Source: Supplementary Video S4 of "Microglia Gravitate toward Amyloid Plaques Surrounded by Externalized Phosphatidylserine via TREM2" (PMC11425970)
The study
The authors grow human iPSC-derived microglia with iPSC-derived neurons or brain organoids, and also use Alzheimer's model mice, to ask how externalized phosphatidylserine (PtdSer), a lipid exposed on damaged neurons, and the receptor TREM2 relate to microglial handling of amyloid-beta (Aβ).

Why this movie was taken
It is the live-imaging part of the basic description of the neuron-microglia co-culture, before TREM2 mutant cells are tested. Neurons were given 2 µM pHrodo-tagged oligomeric Aβ overnight, then dye-labelled microglia were added. Labels in the frames: microglia magenta (CellTracker Deep Red), PtdSer cyan (PSVue dye), Aβ red (pHrodo, brighter in acidic surroundings). Neurons were also labelled (MemGlow-488), but no neuron label appears in the sampled frames. Spinning-disk confocal z-stacks, rendered in 3D with IMARIS; the methods give 2 h of recording. Text labels suggest two side-by-side views: left, all three signals; right, PtdSer and Aβ only. The movie opens with a title card. Frame interval and scale are not known.

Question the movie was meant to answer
Where are the PtdSer and Aβ signals relative to each other and to the microglia, and does this change over time?

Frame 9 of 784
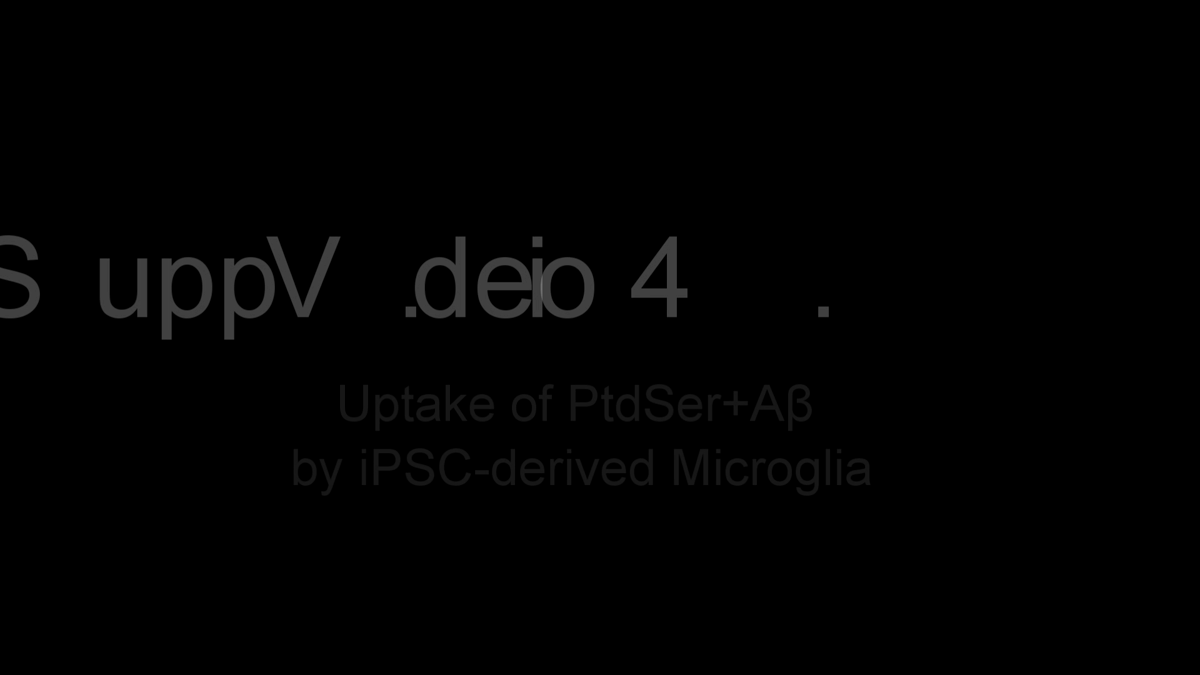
Human microglia, the phagocytes of the brain, have been added to neurons that spent the night with oligomeric Aβ. A healthy neuron keeps PtdSer on the inner leaflet of its plasma membrane using ATP-driven flippases. Under stress, flippases can fail and scramblases can open, exposing the lipid as an "eat-me" signal. In other work, microglia detect it through several receptors and bridging proteins, including TREM2, which binds anionic lipids and signals through DAP12. They then engulf the marked material and pass it to acidifying phagosomes and lysosomes.

PSVue should report accessible PtdSer, although it can also reach the inner leaflet of ruptured cells. pHrodo-Aβ brightens with acidity, but this alone does not prove microglial uptake, because the neurons had hours to take Aβ into their own acidic endolysosomes. The useful test is therefore whether PtdSer and Aβ signals coincide, and whether they lie inside microglia, touch their surface or remain outside, and how that changes.

No cells are visible yet: this frame holds only the title card, so the starting state of the culture is unknown. Its wording, "Uptake of PtdSer+Aβ", is the authors' interpretation, which the coming frames must support.

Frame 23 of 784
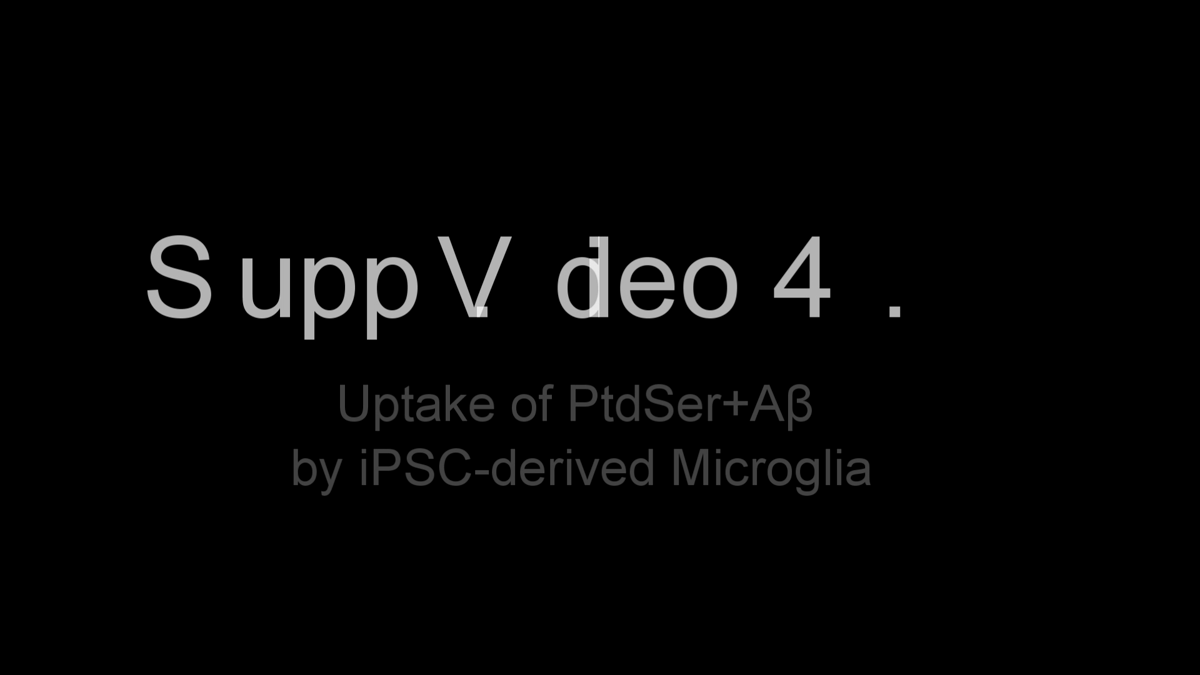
The microglia, neurons, PtdSer and Aβ are still out of sight: only the title card continues through this interval, so nothing can be said yet about what the co-culture is doing, and no recording time can be assigned to these frames.

One point will matter once the cells appear. The microglia joined neurons already exposed to Aβ overnight, and we do not know how long they had been together when imaging began. If Aβ and PtdSer already lie inside microglia in the first image, that would fit earlier uptake, but the act of engulfment would have been missed. Stronger evidence would be a signal that starts outside a microglial cell, is contacted by it, and then moves into its interior in three dimensions.

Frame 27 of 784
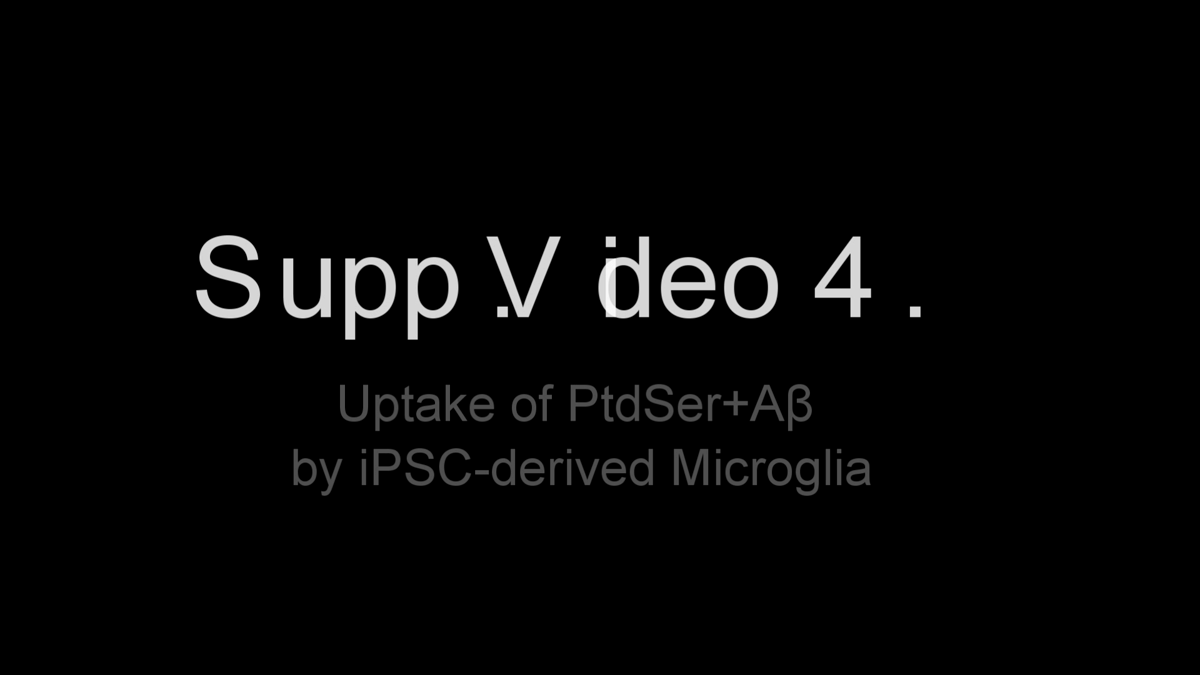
The co-culture has still not been shown: the title card continues through these few frames, so the microglia, the neurons and both cargo signals remain unobserved, and nothing can be concluded about their behaviour.

One more point will help in reading the first images. If PtdSer and Aβ coincide, that overlap would have at least two possible origins. Aβ-loaded neurites may themselves have exposed PtdSer, so that the two signals were already together before any microglial cell arrived. Alternatively, microglia may have taken them up separately and brought them together as phagosomes and endosomes fused with shared lysosomes. Joint signal outside microglia would favour the first origin, whereas signals that merge only within microglia would favour the second. Microglia can also expose some PtdSer of their own when activated or dying, so PSVue at a microglial surface need not be neuronal.

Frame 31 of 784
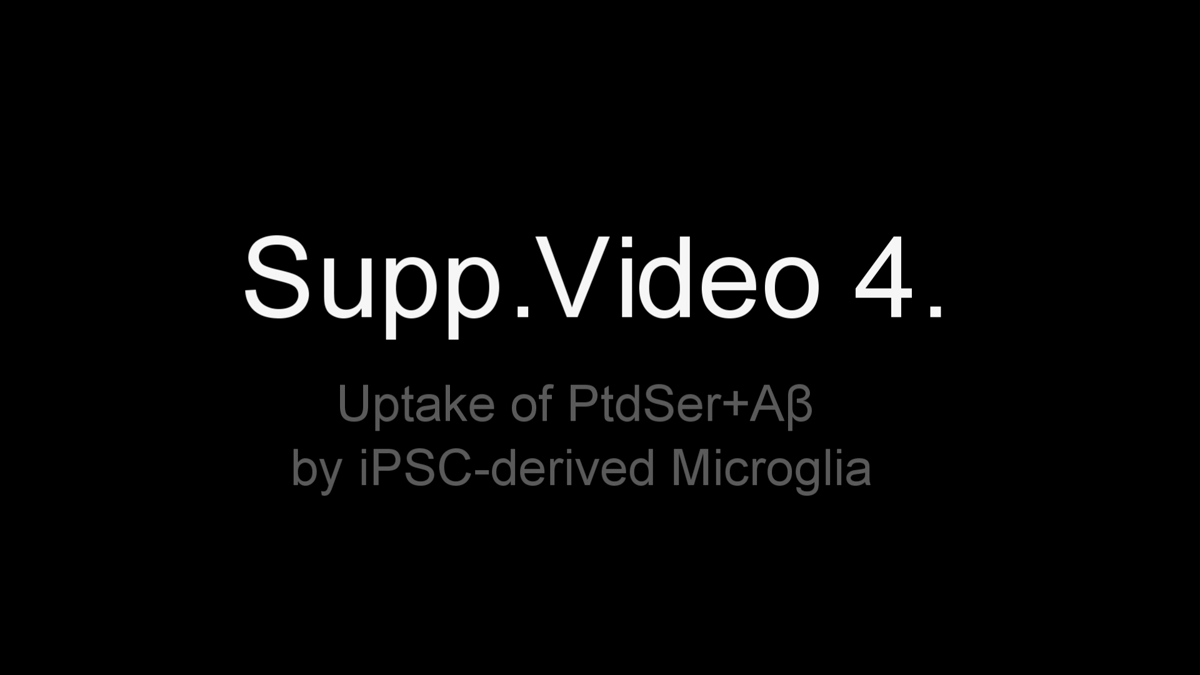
The microglia and neurons are still unseen, because the title card runs through this interval too; the co-culture's behaviour and the positions of PtdSer and Aβ remain unknown.

One expectation about timing is worth setting before the cells appear. In other phagocytes, a newly closed phagosome typically acidifies over minutes to tens of minutes as it gains proton pumps and fuses with lysosomes. Within a 2 h recording, freshly engulfed pHrodo-Aβ could therefore brighten after it enters a microglial cell. Aβ taken from an already acidic neuronal compartment might instead arrive bright, or dim briefly if that compartment broke open, then brighten again. A rise in Aβ signal inside a microglial cell would thus fit phagosome maturation, but cargo gathering into fewer, larger compartments could look similar.

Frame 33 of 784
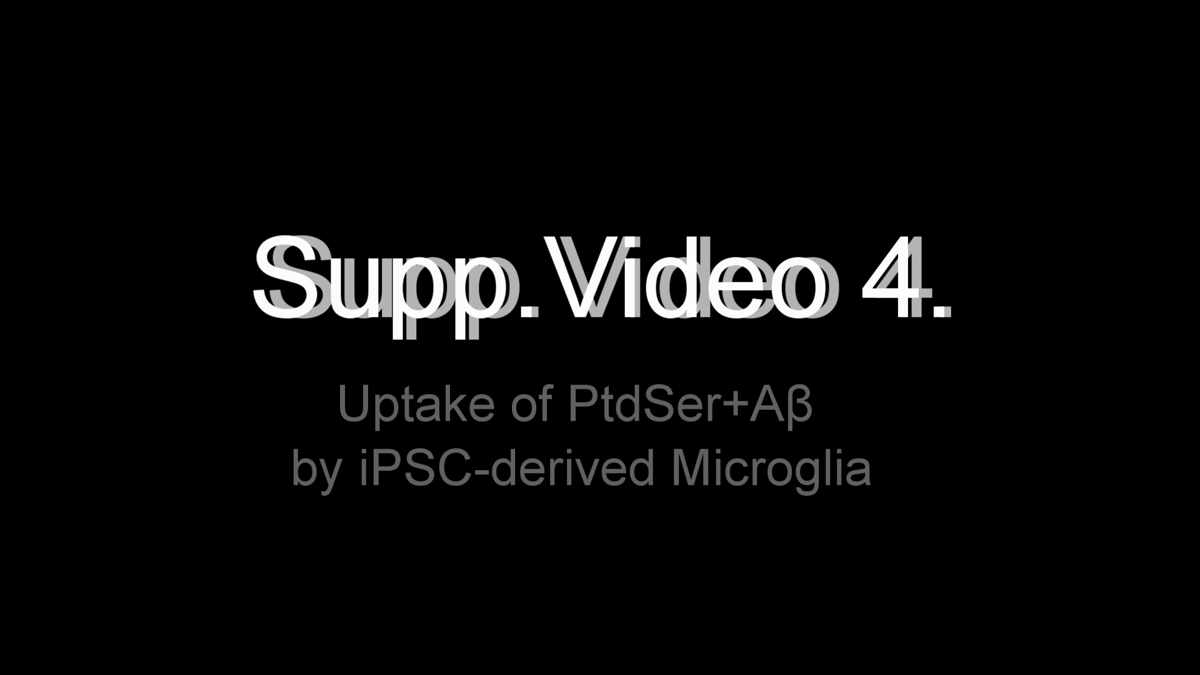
The microglia, neurons and both cargo signals are still out of view. The title lettering is still assembling, so this interval says nothing about uptake.

One feature of the microglial label will help to judge uptake once the cells appear. CellTracker Deep Red is retained mainly in the cytoplasm by reacting with cell proteins, so a large phagosome, whose contents came from outside, should exclude it at first. Engulfed PtdSer or Aβ would then probably sit in a dye-poor pocket enclosed by microglial cytoplasm on all sides, whereas cargo held at the surface, or in a phagocytic cup not yet closed, would remain open on one side. Small endosomes may be too fine to show such a pocket, and in a 3D rendering cargo lying above or below a microglial cell can look internal from a single viewing angle.

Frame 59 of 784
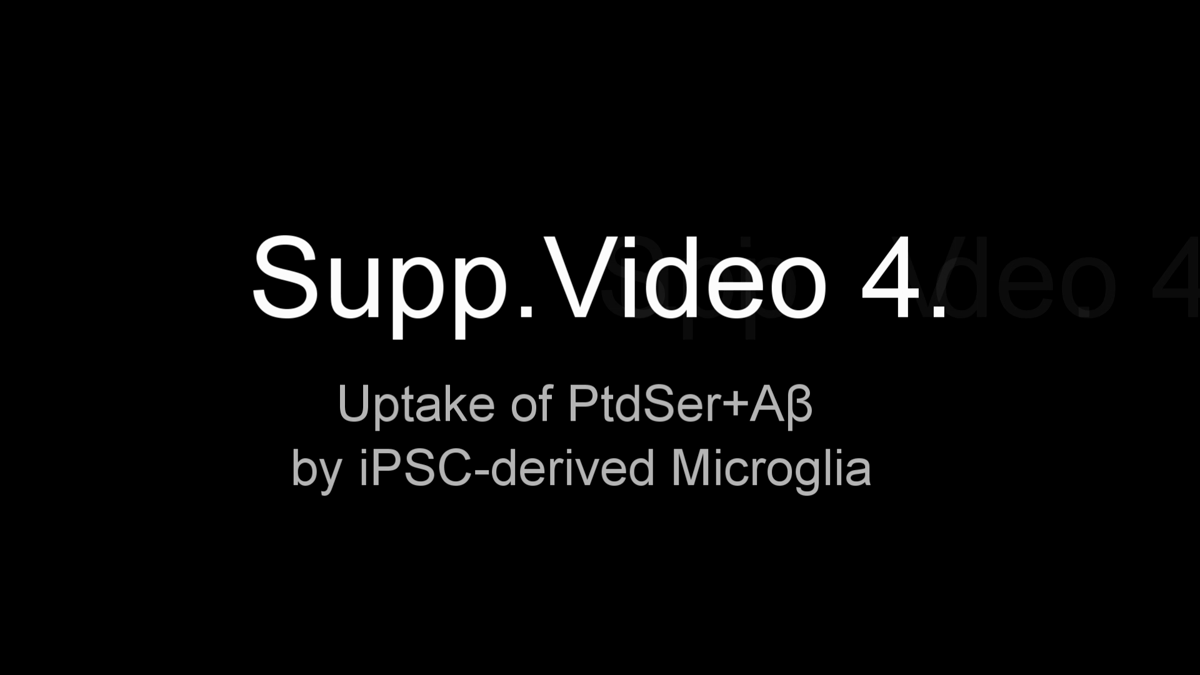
The microglia, neurons, PtdSer and Aβ remain unseen, so this interval adds no evidence about uptake; the title is still being animated in.

One limit on the coming images concerns the source of the cargo. If the neuronal membrane label is indeed not displayed, PtdSer or Aβ outside microglia cannot be assigned directly to a living neurite, a detached fragment or a dead cell. Signal strung along a thin, continuous path would probably follow a neurite, whereas isolated rounded clusters would fit debris, swollen neurites or dying cells. The distinction matters because microglia can nibble small pieces from a living neuron or engulf the remains of a dead one, and PtdSer can promote both.

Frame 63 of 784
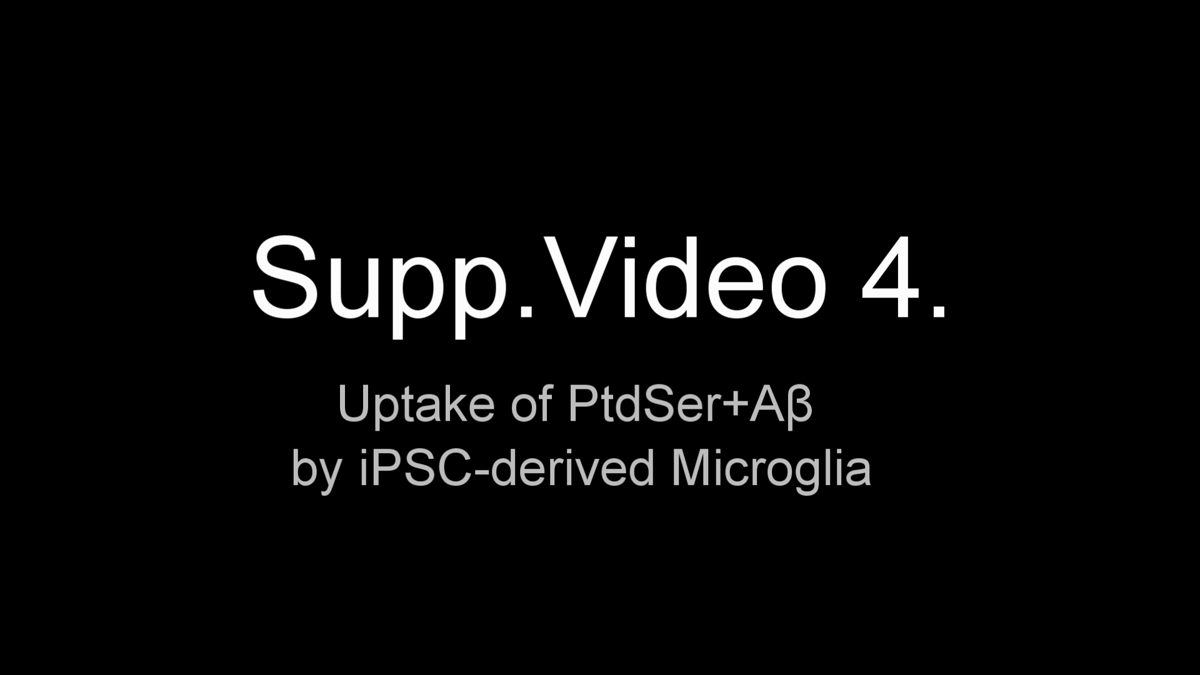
The microglia, neurons, PtdSer and Aβ are still hidden behind the settled title card, so this interval adds nothing about contact, uptake or the order in which they occur.

One further point will help if the two signals part company later. PtdSer and Aβ need not last equally long inside a microglial cell: in other work, lysosomal enzymes break down phospholipids, whereas aggregated Aβ can resist digestion for hours to days. PSVue binds PtdSer through zinc, and this binding probably weakens at low pH, while pHrodo brightens. A compartment that loses PtdSer signal but keeps or gains Aβ signal would therefore fit a maturing phagosome, but it would not show that the lipid had been digested, and bleaching of PSVue could look similar.

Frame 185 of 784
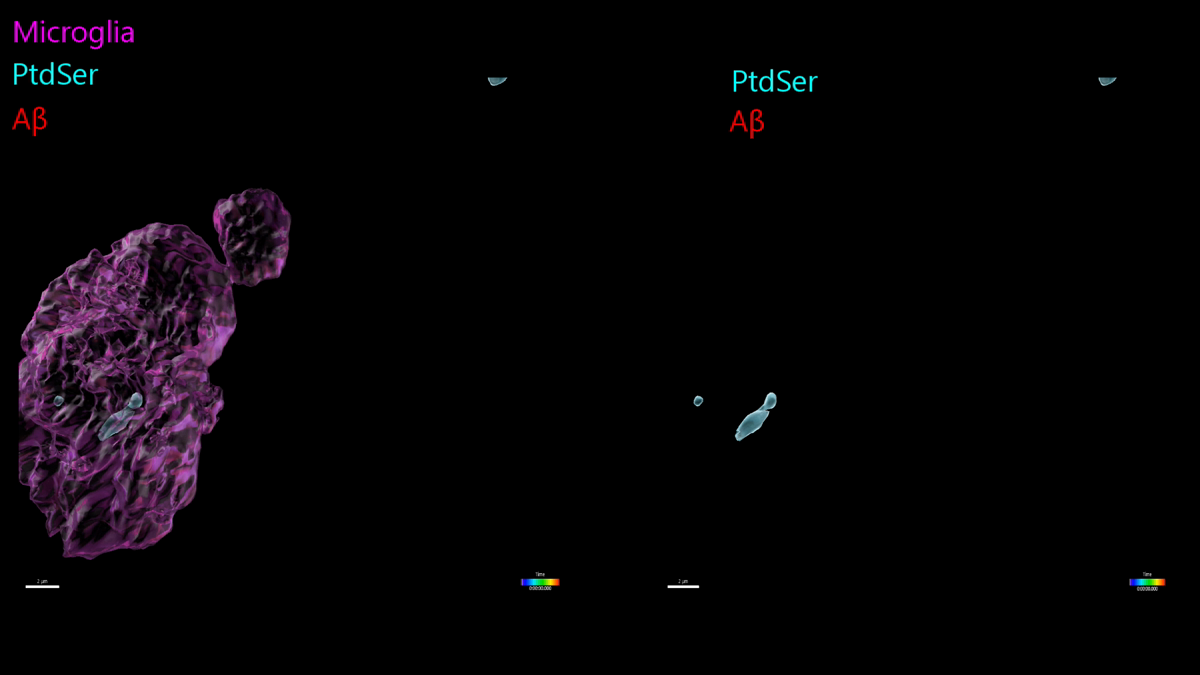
A rounded, amoeboid microglial cell, with a smaller labelled lobe or neighbouring fragment touching it, already has PtdSer-bearing material within its outline as the recording starts; the on-screen clock appears to read zero. The material is a small particle and an elongated body with a rounded end, a few micrometres long if the scale bar reads 2 µm. Its shape would fit a piece of neurite or membrane debris, but its source is unlabelled. The microglial surface partly veils these objects, so they probably lie inside the cell, although material beneath it would look similar. Another PtdSer object lies well away from the cell, so not all of it is microglia-associated.

No Aβ object accompanies the PtdSer in the paired view. Aβ may be absent, or present in a compartment too weakly acidic for pHrodo to reach the rendering threshold. Any engulfment of the material within the outline preceded this image, so uptake itself has not been seen.

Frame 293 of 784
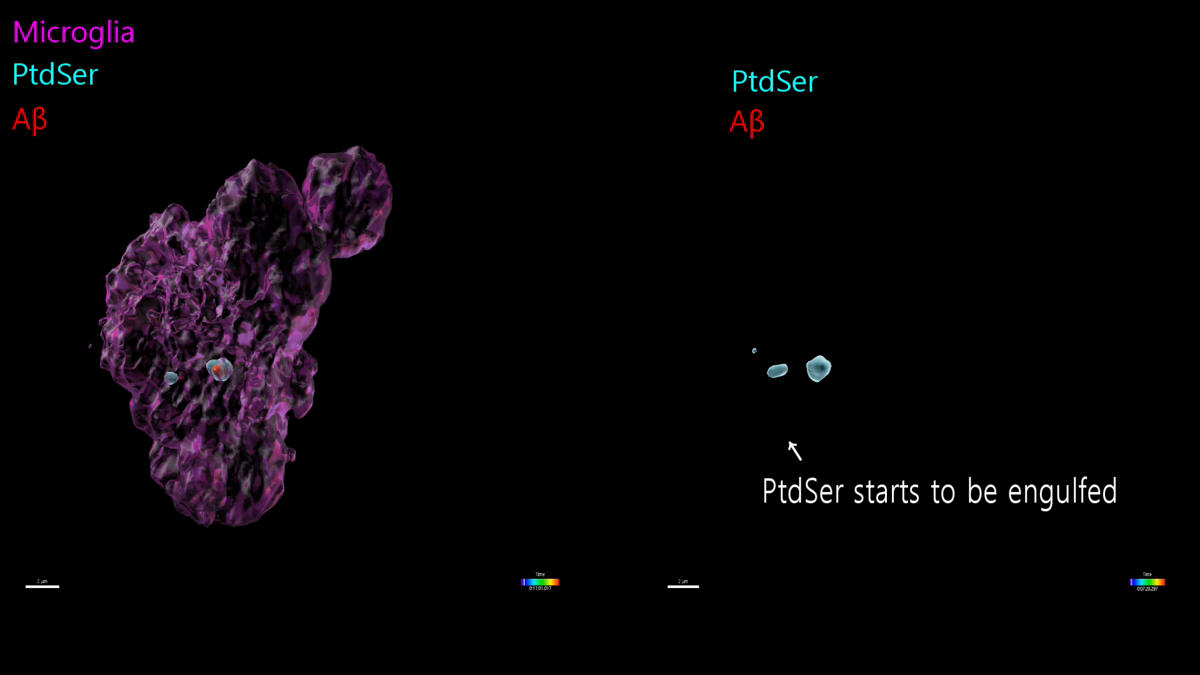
The microglial cell is probably maturing a phagosome: at 11 min by the clock, Aβ signal appears for the first time, within its larger PtdSer-bearing body. That body first rounded from an elongated, two-part shape into a compact one, consistent with membrane debris being packed into a vacuole. Aβ then emerged inside the PtdSer outline. A second PtdSer body became visible under 3 µm away at about 7 min and is still Aβ-negative, while the small particle present from the start shrank and fell below detection. Aβ may have entered with the PtdSer and brightened as the compartment acidified, or arrived by fusion with an acidic endosome; a signal just crossing the rendering threshold could look similar.

The paired view still lacks Aβ because it trails by about one time point, so its absence there is not contradictory.

The caption places the start of engulfment here, but the PtdSer already lay within the microglial outline, so entry was not seen. In the first step the distant PtdSer object moved about 3 µm while the cell's cargo moved under 1 µm, so it was not simply drifting with the cell. It was already cut off by the edge of the rendered volume and has now gone, probably beyond that edge.

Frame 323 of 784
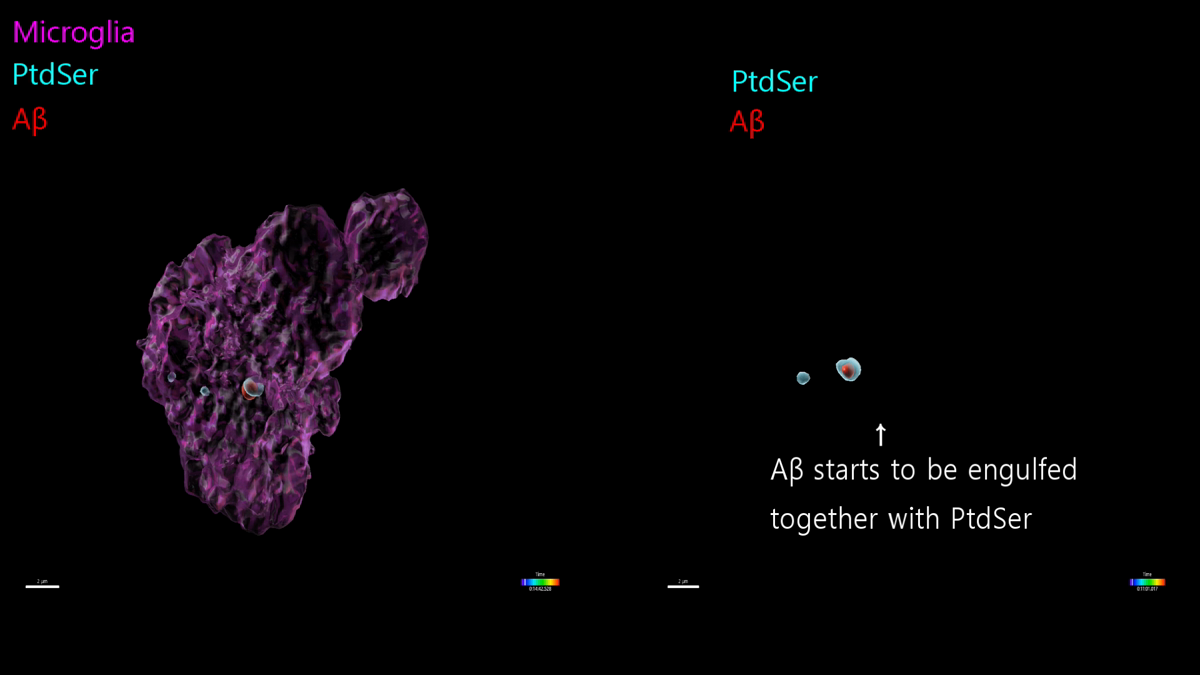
The compartment in the microglial cell now holds Aβ and PtdSer side by side rather than one within the other. At the newest time point, 3.7 min later by the clock, the Aβ signal in the larger PtdSer body has grown only modestly, by roughly a quarter in projected area, but it now reaches past the body's edge, and the PtdSer forms a partial cap. That is expected if Aβ and membrane debris share a vacuole but fill different parts of it; a docked, Aβ-loaded endosome would look similar. Further acidification or more Aβ may explain the small rise, though so could thresholding. The second PtdSer body has shrunk by about half and remains Aβ-negative, through lipid breakdown, dye loss or thresholding.

The paired view, one time point behind, confirms Aβ in the larger body. The caption describes Aβ engulfment, but no Aβ was seen crossing from outside, so maturation after an earlier, unseen entry fits better. A tiny third PtdSer particle is visible near the place of the particle seen at the start, so it is probably the same one returning above detection rather than a new arrival. The cell has shifted with its cargo and shortened slightly.

